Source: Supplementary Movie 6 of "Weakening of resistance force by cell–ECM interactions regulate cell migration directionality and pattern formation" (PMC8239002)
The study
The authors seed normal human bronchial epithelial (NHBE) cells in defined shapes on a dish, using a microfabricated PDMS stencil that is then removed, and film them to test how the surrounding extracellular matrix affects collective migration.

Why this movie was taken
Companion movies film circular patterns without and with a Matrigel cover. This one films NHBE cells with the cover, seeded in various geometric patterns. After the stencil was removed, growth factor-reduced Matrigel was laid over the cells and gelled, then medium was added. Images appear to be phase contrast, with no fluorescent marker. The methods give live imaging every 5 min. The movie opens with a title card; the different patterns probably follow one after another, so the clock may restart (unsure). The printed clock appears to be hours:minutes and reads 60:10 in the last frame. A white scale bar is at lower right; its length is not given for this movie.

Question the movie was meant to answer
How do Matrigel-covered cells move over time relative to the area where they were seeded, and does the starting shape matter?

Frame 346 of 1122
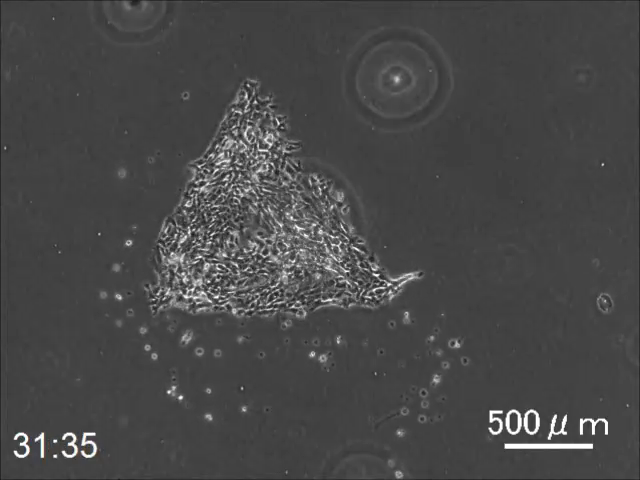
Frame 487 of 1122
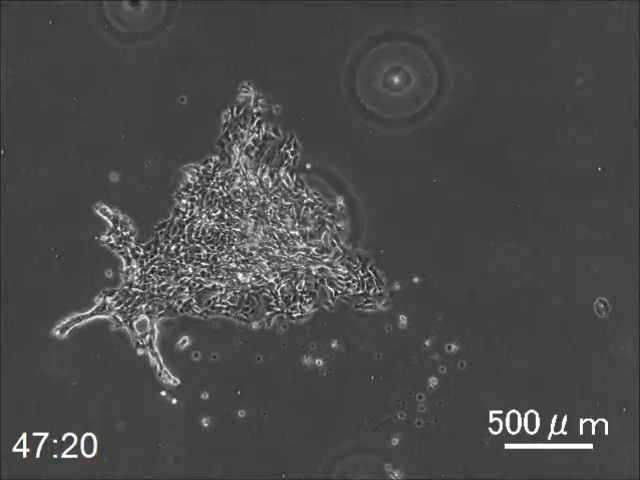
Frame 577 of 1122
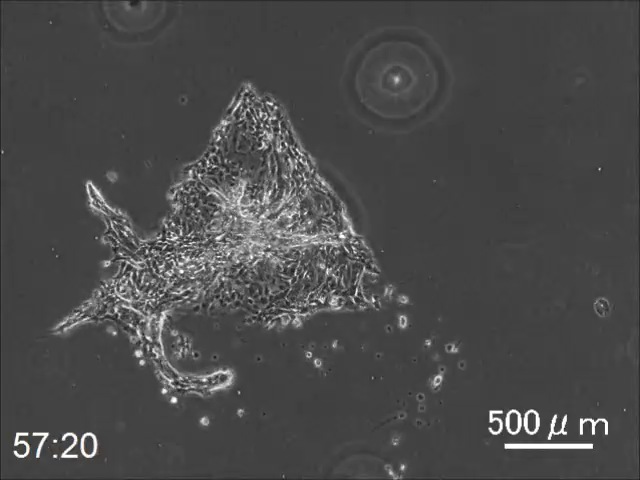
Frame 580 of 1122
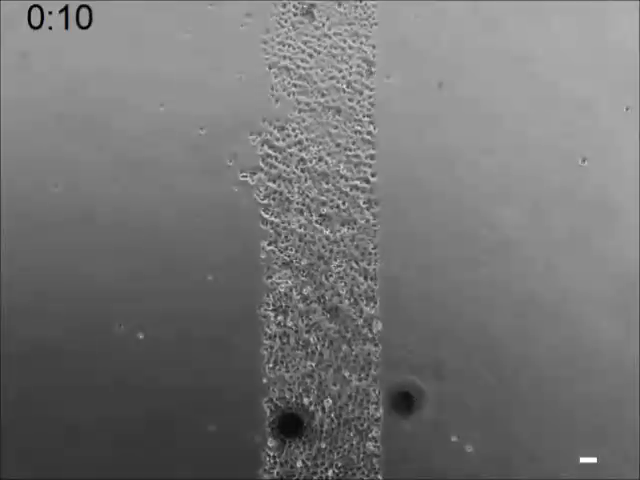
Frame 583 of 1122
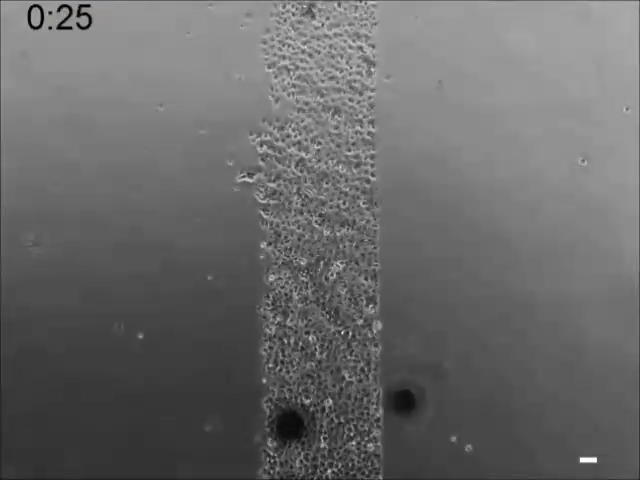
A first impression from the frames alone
Delayed collective invasion: one region splits into three cords after more than 30 h. Seen: after more than 30 h of confinement, the left corner region moves outward as the sheet drifts toward it. By 39:35 it has split into three tips separated by smooth concave arcs, and the tips become multicellular cords. One tip comes from the flank rather than the corner itself. Inference: pressure or cell supply from the drift may trigger breakout, followed by a finger-like instability or gel cleavage. The delay could reflect slow proteolysis, increasing cell number or gel ageing.

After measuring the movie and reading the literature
Gel-covered cell triangle breaks out as three cords
A triangular sheet of human airway cells trapped under gel sloshed right and then left inside its outline, and after about 32 h three thick cords of cells left one corner region and pushed into the gel, but flow at an edge site did not predict where cells would exit.

Airway cells seeded as a triangle under Matrigel stay in their footprint at first but keep moving inside it. The sheet sweeps right at 7-15 um/h from 7 to 18 h, reverses after 22 h, and sweeps left, peaking at 26 um/h near 30 h. Static landmarks barely move, so this is cell movement.

The breakout is real in this one triangle. A south tip appears at 32.5 h, a west tip at 34-35 h and a flank tip at about 36 h. Smooth concave arcs separate them by 39.6 h, and by 52 h the west and flank cords reach about 720 and 560 um. They start as separate buds, not as one that splits. The first reader also missed an earlier exit at the right corner, from about 22.7 h, which reached about 280 um and then largely collapsed. The 30 h delay holds only for the lasting exit.

The proposed trigger is not supported. At sheet scale, 2 of 2 exit episodes followed or overlapped a sweep to their side, but that was noticed afterwards. Tested across 24 edge sites, past flow did not predict outgrowth (r = 0.01-0.06, none of six settings significant), while concurrent flow did correlate (r = 0.31-0.36), so the measurement was not blind. Flow at the left corner rose only with or after the first tip. In the circle, 2 of 6 settings passed (best r = 0.35), and the longest cord arose where prior flow was inward. Flow may follow exit, as tips draw cells behind them. The cords lengthened most at 40-52 h, when drift had nearly stopped.

Delayed cords occurred in 2 of 2 closed, covered, unmodified NHBE islands. They were absent in a covered strip and in a covered MDCK triangle, which differ in shape or cell type, and in uncovered sheets.

The best remaining account is the authors' own: the gel weakens locally, a few cells leave and others follow. Gel strain, pressure, proteolysis and cell number cannot be seen here. Bubbles are not excluded with four exit origins (p = 0.21).

The paper reports confinement, later exit, pushing and track-following, and mentions interface instability. Its supplementary triangle panel stops at 35 h without cords; Fig. 1b shows a triangle at 24 h only. What is left as new is a description: three separate cords, one collapsed exit, and a mostly negative test of flow as the trigger.

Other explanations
1. Whole-sheet drift triggers exit: about 15%. FOR: 2 of 2 exit episodes in this triangle followed or overlapped a sweep to their side, seen after the fact. In the circle, past 4 h flow predicted the next 4 h gain up to 60 h (r = 0.35, none of 15 dependent rotations matched; also r = 0.25 at 8 h). AGAINST: only those 2 of 6 circle settings passed; the others gave -0.03 to 0.24. At the 150 um threshold only 7 of 16 circle sectors ranked in the top 4 for prior flow (4 expected); mean rank 6.5, 6.1 and 7.2 at three thresholds against 8.5 by chance (fewer sectors at 200 um). The sector of the long cord ranked 12, with inward flow of 11 um/h. Triangle site test null. Prior 8 h ranks of the four tips among 24 sites: right 9, south 8, west 7, flank 5; at 4 h: 24, 8, 2, 5. The right tip grew against reversed flow. The apex had outward flow of about 10-13 um/h at 23-27 h without an exit.
2. Exit causes the flow (tips pull followers): about 15%. FOR: flow correlates with concurrent gain better than with later gain in both islands. AGAINST: leftward sheet drift began before the left tips.
3. Corners, chemotaxis or stress at convex sites: about 10%. AGAINST: apex fails, flank cord is off-corner, circle has no corners.
4. Gel defects at bubbles or debris: about 10%. Origins average 110 um from a bubble, perimeter median 120 um, p = 0.21, four origins only.
5. Finger instability or gel cleavage: untestable without a gel marker. The authors themselves name interface instability. Separate onsets count against one bulge splitting.
6. Proteolysis, cell number or gel ageing for the delay: untestable here.
Controls are weak: the strip (flow 35-45 um/h along its sides) has another geometry, and MDCK (drift under 1.5 um/h) is another cell type.

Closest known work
Nearest: PMC8239002 (source, opened). Same cells and gel, delayed exit, weakening, pushing and track-following. Left as new: the description and timing of three separate cords and a collapsed earlier exit, and a mostly negative flow test.
PMC6110746 (passages opened): in MDCK and HaCaT, raised traction and stress among followers precede leader cells. Same question of bulk choosing site; differs in having no gel cover and a response within hours, and followers pull.
PMC3720598 (passages opened): commentary; invasion from high-stress ends of engineered mammary tissue in collagen. Differs: fixed geometry, cancer cells, no sheet flow.
PMC9998089, PMC11285874 and PMC4831833: abstracts only; strand width and proteolysis, internal flow under confinement, shape and edge speed.
The authors' earlier patterned-NHBE paper (their ref. 35) was not found in the search or read, and may already show such cords.

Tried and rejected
My first version favoured flow as the trigger (55%); the triangle site test, run afterwards, was null, so I withdrew it. Stage drift and splices rejected. Bubble proximity: no excess. Single-bud splitting rejected by onset times. First footprint mask included debris; replaced by a fitted triangle. Checks returned no output, a check stopped partway and a check found no file; rerun as checks. MDCK speeds used 18 px for a bar measuring 14 px, so multiply by about 1.3. Lag windows and end times were chosen by me, without correction for six settings per island.

